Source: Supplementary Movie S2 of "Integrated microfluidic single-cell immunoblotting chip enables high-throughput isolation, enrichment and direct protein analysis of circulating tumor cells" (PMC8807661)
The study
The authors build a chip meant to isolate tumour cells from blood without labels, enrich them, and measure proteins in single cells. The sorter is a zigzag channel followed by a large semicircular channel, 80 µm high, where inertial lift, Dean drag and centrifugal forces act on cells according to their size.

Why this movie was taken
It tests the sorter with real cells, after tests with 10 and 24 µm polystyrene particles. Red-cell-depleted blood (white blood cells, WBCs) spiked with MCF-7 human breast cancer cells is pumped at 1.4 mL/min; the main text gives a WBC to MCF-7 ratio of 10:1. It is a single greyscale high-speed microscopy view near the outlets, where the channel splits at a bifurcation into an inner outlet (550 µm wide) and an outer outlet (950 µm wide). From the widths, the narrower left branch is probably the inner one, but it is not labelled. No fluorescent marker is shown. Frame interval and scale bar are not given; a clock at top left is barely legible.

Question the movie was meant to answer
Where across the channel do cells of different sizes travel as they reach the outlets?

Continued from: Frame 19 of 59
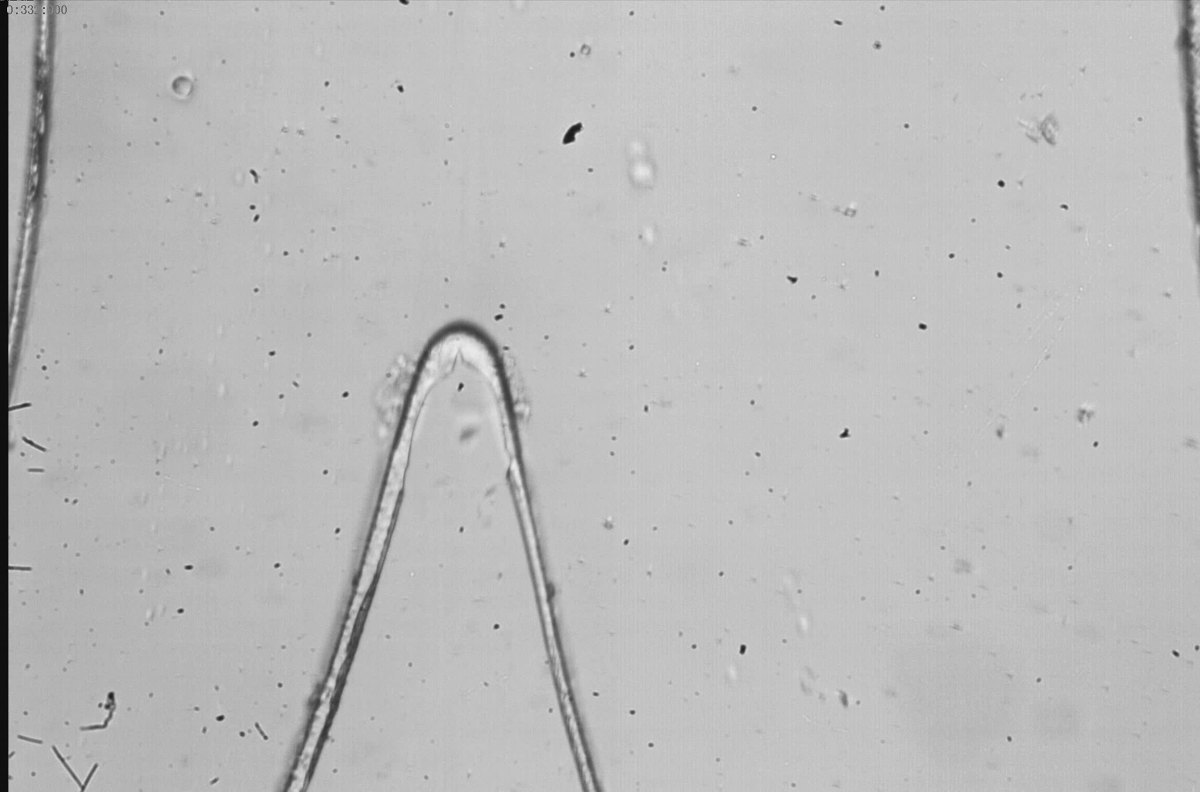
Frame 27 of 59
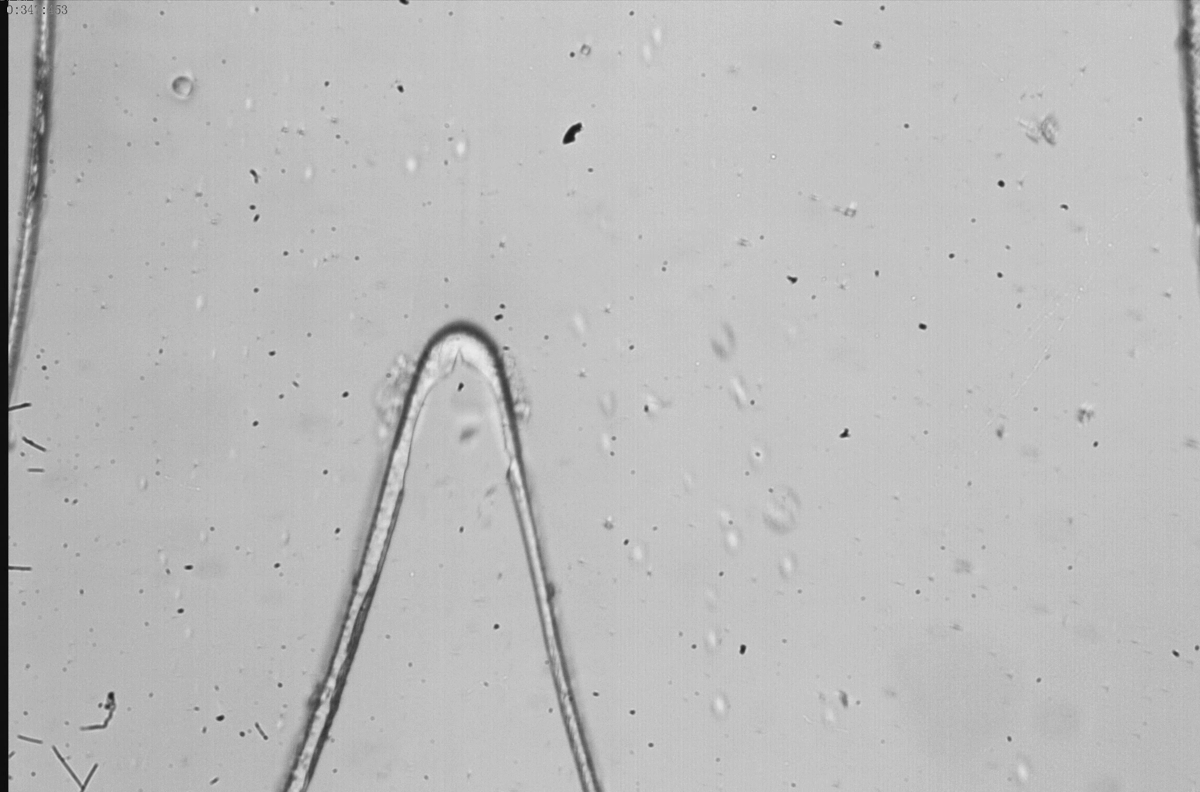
The sorter receives its densest mixed burst so far, and most of it still drains into the wider branch. Before it, a large, two-lobed body, probably a doublet or clump, led by a file of smaller cells, had already passed down that branch. The burst then crossed in one step, about 2 ms if the clock counts milliseconds, too fast for much re-sorting. Its broadest member, with a granular, lobed outline, stayed in the large-cell lane; it is probably a big MCF-7 cell or compact clump, perhaps out of focus.

One smaller bright cell travels well outside it, so my size ranking across the lane is only a tendency. Crowding may be partly responsible, because cells disturb one another's focusing, but its upstream history is unseen.

Small, brighter cells now also feed the narrow branch, and one is already level with the divider tip. These are probably white cells, supporting partial separation. Two more approach near the tip's line, their outlet undecided.

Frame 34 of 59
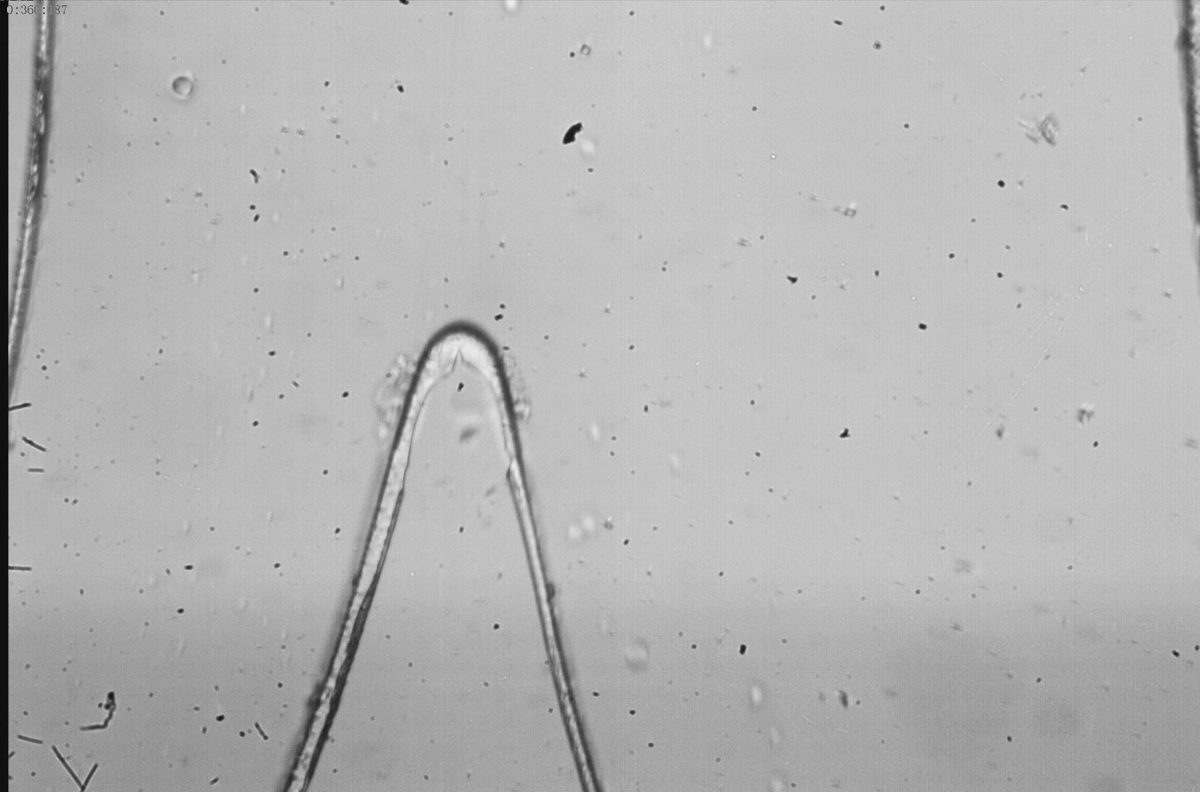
The fork draws its wide-branch stream from beyond the tip, on the narrow-branch side. A touching pair of cells approached clearly on that side, yet bent around the tip and ran down the wider branch, confirming that the dividing streamline is curved. The pair sped up after clearing the tip, as expected where flow slows near a stagnation point. Its members stayed together, unlike the pair that loosened earlier, so they are probably an adherent doublet.

A large round cell, probably MCF-7, approached in line with the tip and also went wide, close to the divider, while smaller cells travelled farther out. This further weakens my size ranking across the lane: size biases position but does not fix it.

The dense burst cleared the wider branch, another followed, then a lull before this group, so supply remains irregular. One fairly bright cell did enter the narrow branch, moving more slowly. It is probably a white cell, though a small MCF-7 cell lost to that outlet cannot be excluded.

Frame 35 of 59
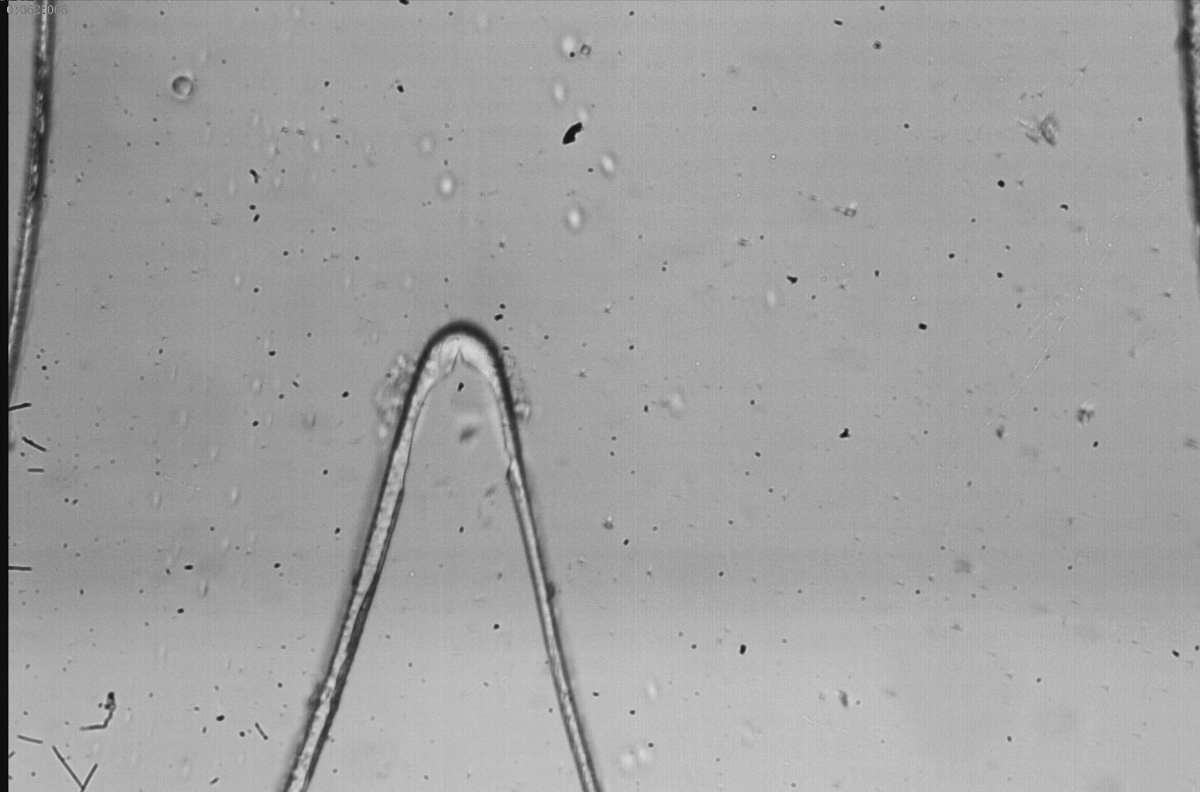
The sorter now receives a fresh burst on the wide-branch side, in the usual lane. About five bright cells, probably MCF-7 with some white cells, enter together. Small, faint cells, probably white cells, also look more numerous in the narrow branch, scattered across much of it rather than in a file, as expected if weaker lift leaves small cells loosely focused. The lighting has changed sharply in this frame, however, and with contrast evened out only about thirteen can be detected upstream of the tip, against about eight just before. Their apparent surge is therefore mostly a matter of visibility, and does not show that both streams filled together.

The touching pair has travelled far down the wider branch and remains together at the same spacing, strengthening the adherent-doublet reading. The large round cell probably left the view ahead of it.

Two bright cells approach slightly to the narrow side of the tip's line. Similar cells were earlier drawn into the wider branch, so these will test the curved dividing streamline; their outlet is still undecided.

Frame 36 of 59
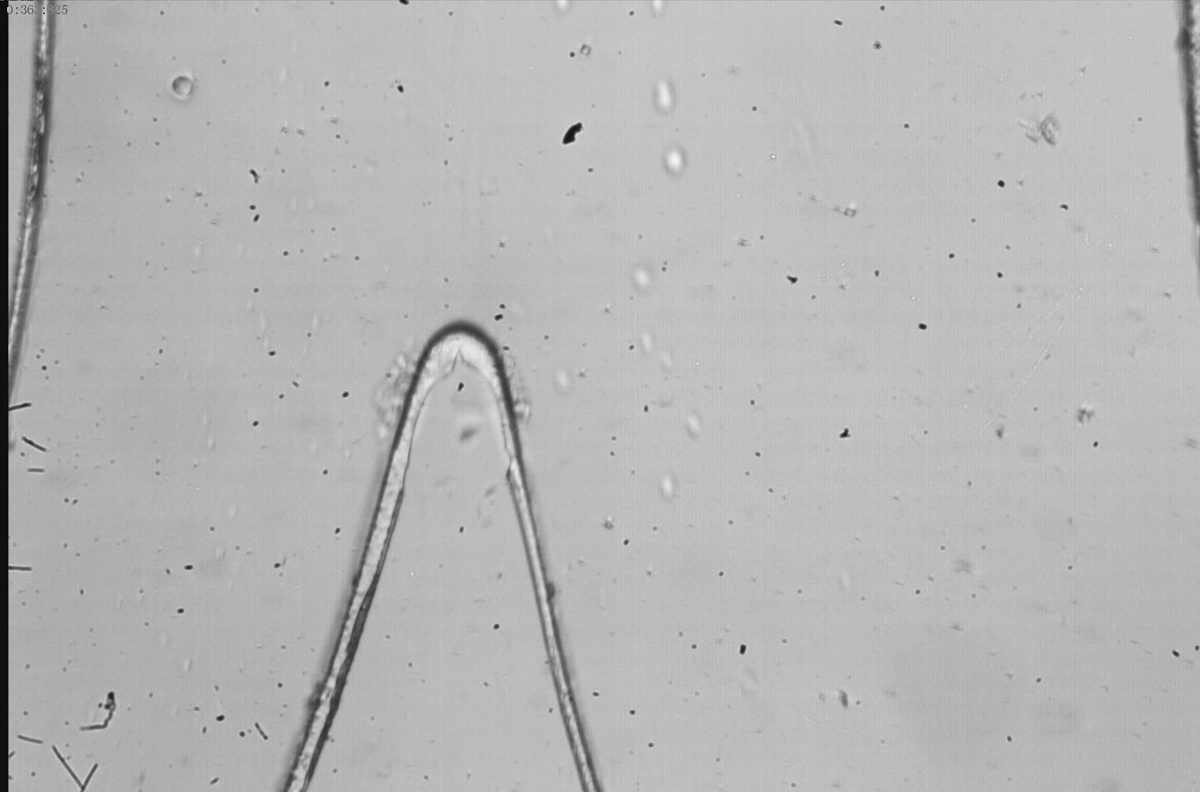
The wide branch draws in fluid from beyond the divider tip, and two more cells now support this. Of the two cells on the narrow side of the tip's line, the brighter one has rounded the tip into the wide branch, close to the divider. It covered about a fifth less distance than cells farther out, as expected near a stagnation point. The fainter one probably followed: a cell of its brightness now lies just above the tip on the wide side, having moved less far still.

The five bright cells also went wide, drifting outward together and largely keeping their formation. Narrow-branch cells, probably white cells, can be tentatively matched and advanced only about three-fifths as far. If the streams themselves are that slow, that branch probably meets more downstream resistance, which would explain the curved dividing streamline; cells riding near the floor or roof would also lag.

Two large, bright cells, probably MCF-7, now enter clearly farther out than the last burst did. Size-dependent focusing could explain this, but the lane itself evidently varies.

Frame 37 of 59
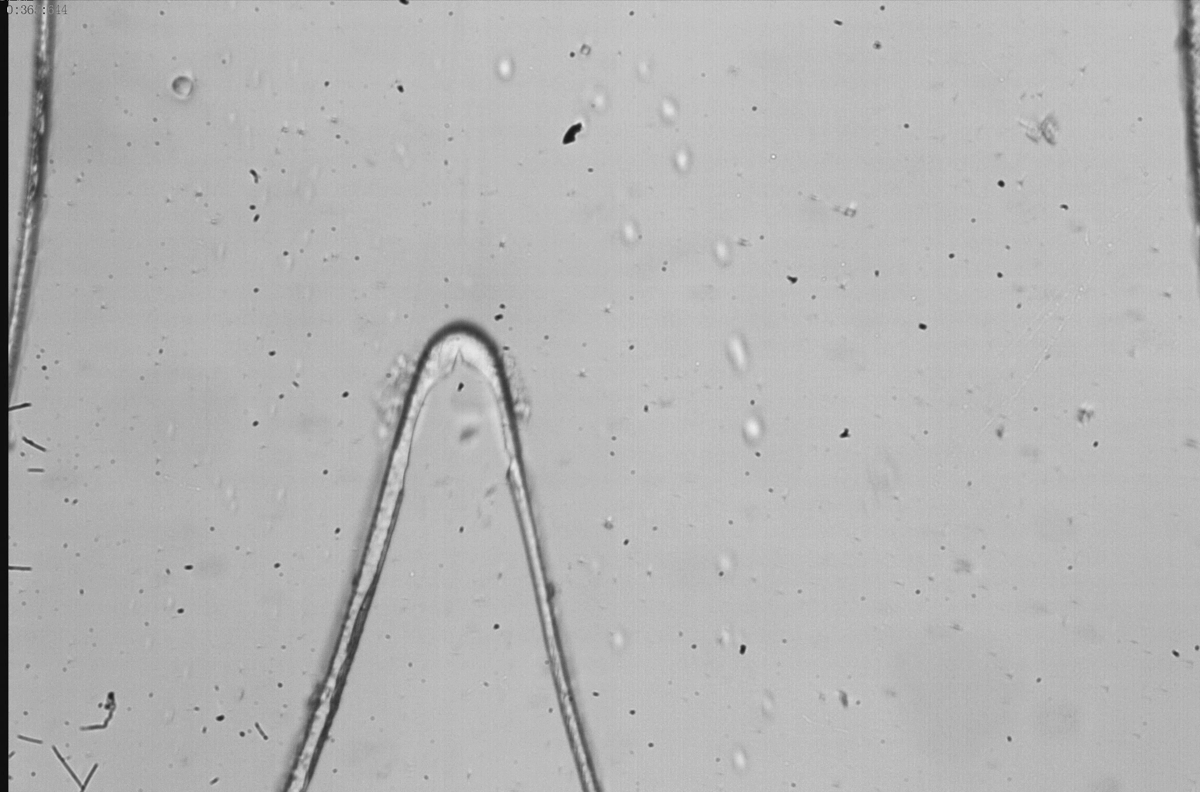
The fork passes the whole incoming group into the wider branch with its formation almost unchanged, again passive carriage of cells sorted upstream. The two large cells have cleared the tip well outside the previous burst's path at that level, confirming that the lane varies. The rear one is still elongated and tilted along the flow beside a rounder neighbour, which favours a deformed cell or doublet over motion blur.

The cell that rounded the tip now covers only about a tenth less distance than those farther out, versus a fifth before. It is probably speeding up as it leaves the slow fluid around the stagnation point.

Another burst is entering, widely spread: two bright, probably MCF-7, cells lead near the usual lane, with others nearer the divider. One is slightly wide-side of the tip's line, its outlet undecided. A large, very faint body much farther out may be an unfocused cell or clump. Only faint cells, probably white cells, are visible in the narrow branch.

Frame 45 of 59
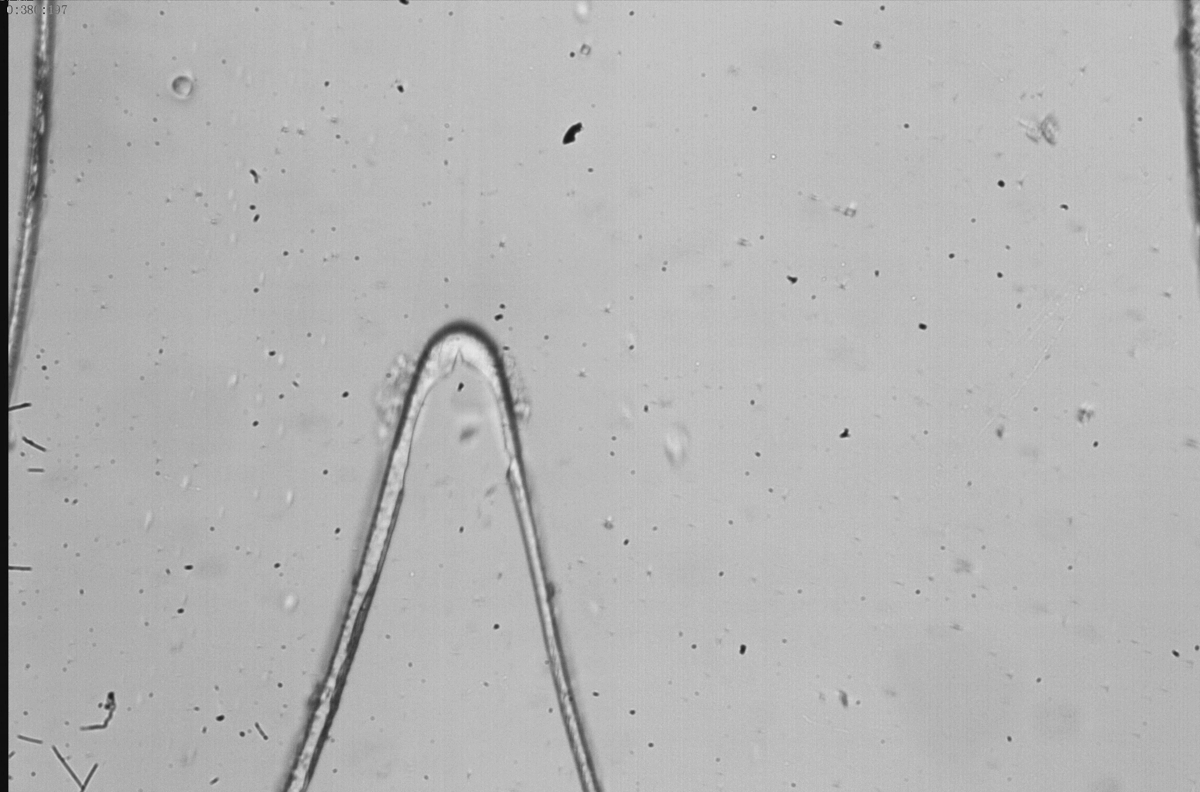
The sorter goes from a burst to a lull and back again, and its lane does not track size strictly. The burst drained into the wider branch, including the cell just wide-side of the tip's line, whose outlet I had left open. Two groups followed. In the first, a touching pair crossed side by side and stayed together, probably a doublet, while a single cell ran well outside it. In the second, an irregular clump, larger than any single cell, passed the tip intact and is now fading in the wider branch. It runs nearer the divider than the two large single cells did earlier, perhaps because of its irregular shape or its entry position. It could be cohering MCF-7 cells or a white-cell aggregate.

Cells near the boundary now show where the flow divides. Two moderately bright cells came in on the narrow side of the tip's line by about a twentieth of the channel width, passed almost against the tip and were drawn into the wide branch, slowing near the stagnation point. A fairly bright cell that approached at about twice that offset instead entered the narrow branch at a steady pace, nearly three-fifths of the clump's. The dividing streamline therefore lies between those paths. The other narrow-branch cells are small and faint, probably white cells.

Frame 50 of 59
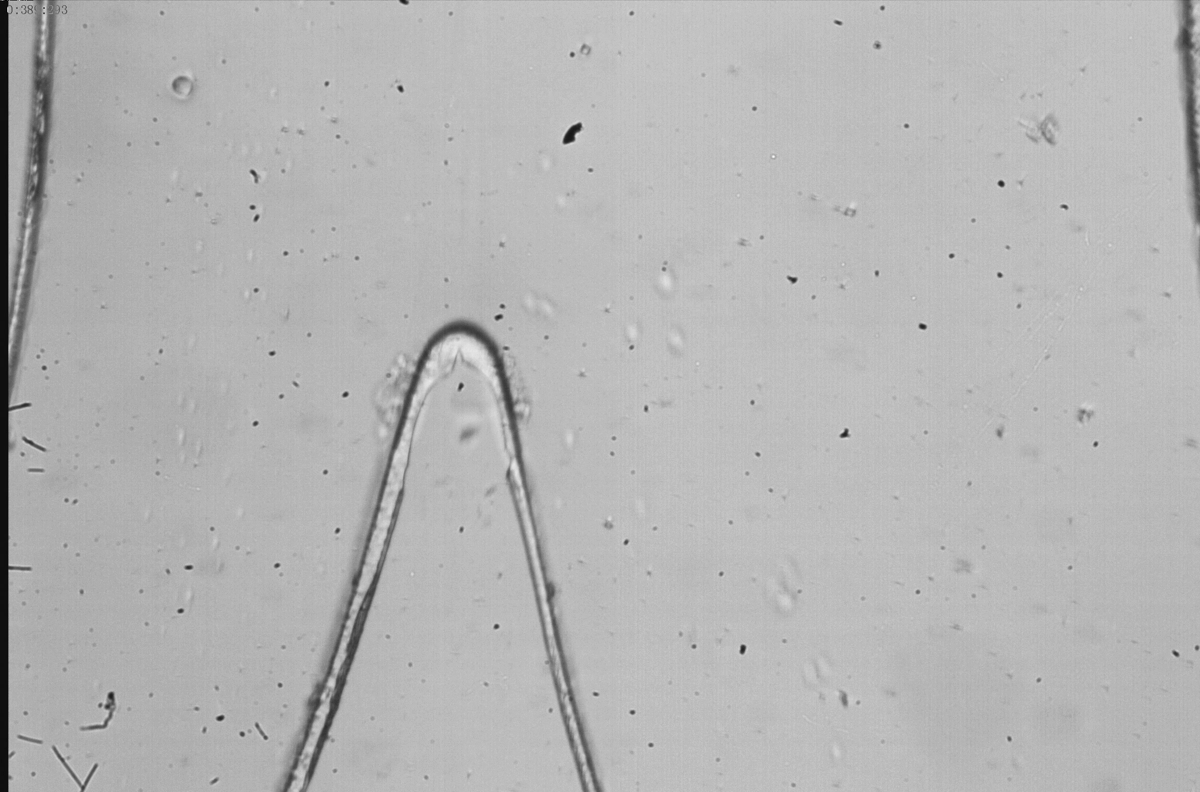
The sorter handles bursts in quick succession, and the wide branch still captures nearly all the brighter cells. A five-cell burst passed the fork in nearly unchanged formation; its largest member, probably MCF-7, ran in the middle of the group, so size again did not rank cells across the lane. The earlier irregular clump left the view still together.

A closely packed chain followed. It stayed compact at the fork, then appears to have opened into two smaller groups downstream. It was therefore probably a hydrodynamic train or a loosely held aggregate, unlike that clump.

A close pair approaching slightly narrow-side of the tip's line was probably drawn to its wide side, lagging its neighbours. This again supports the curved dividing streamline, and if these are white cells, it is one way purity falls. Meanwhile the fairly bright cell in the narrow branch continued down it at just over half the clump's pace. Many small, faint, scattered cells now populate that branch, probably white cells: enrichment, but not complete separation.

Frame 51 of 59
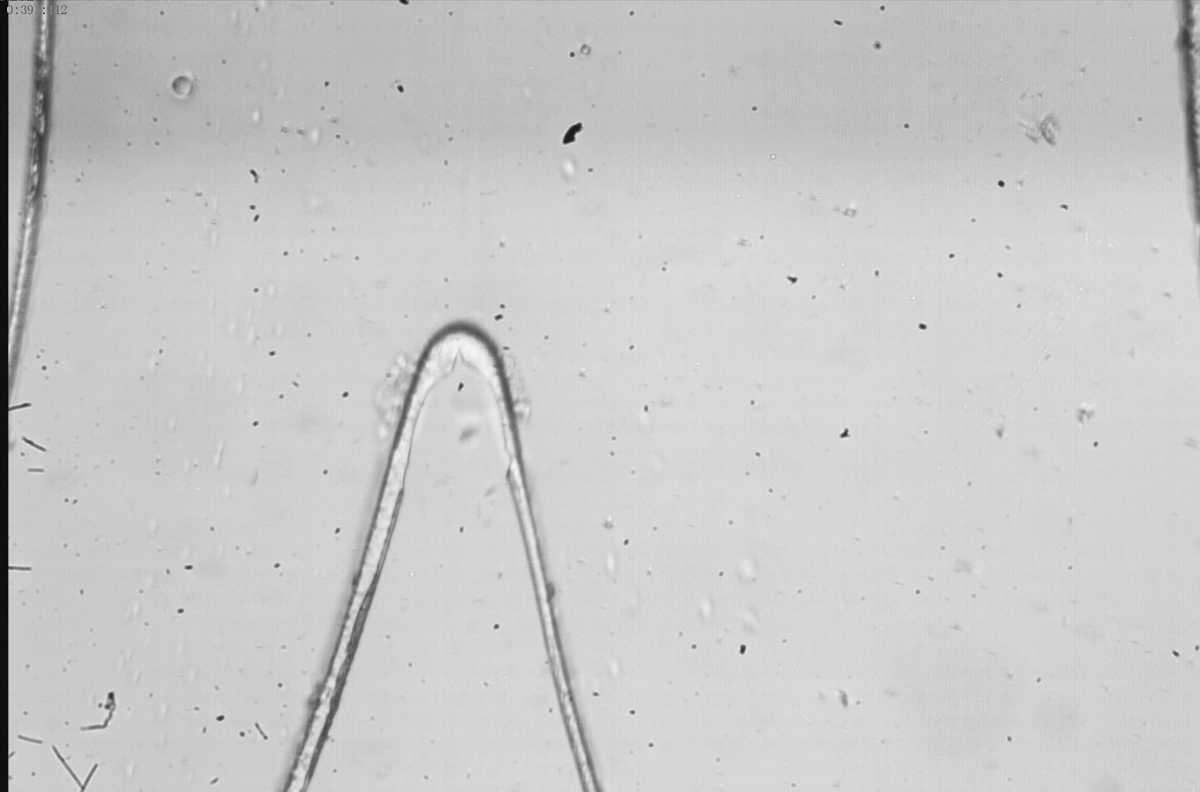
The fork carries the last burst down the wider branch as a lull begins there, while the narrow branch stays supplied. Three bright cells that had been level with or just above the divider tip, perhaps MCF-7, now lie well down the wider branch in nearly the same triangle, so the flow moves them together without visible migration between lanes. The close pair that rounded the tip followed nearer the divider, covering about a tenth less distance. A cell closer still to the divider lagged by about a fifth, as expected in slower near-wall flow. The two groups from the opened chain have left the view, and only one conspicuous large cell follows, in the usual lane.

In the narrow branch, small, faint cells, probably white cells, look more plentiful, but the image has brightened abruptly. With contrast evened out, their number is about the same as just before, while the bright cells on the wide side have fallen by more than half. Steady small cells during a lull in large ones would fit two populations arriving partly independently, though cells also linger longer in the slower narrow stream. Two somewhat brighter cells approach well to the narrow side of the tip, their outlet undecided.

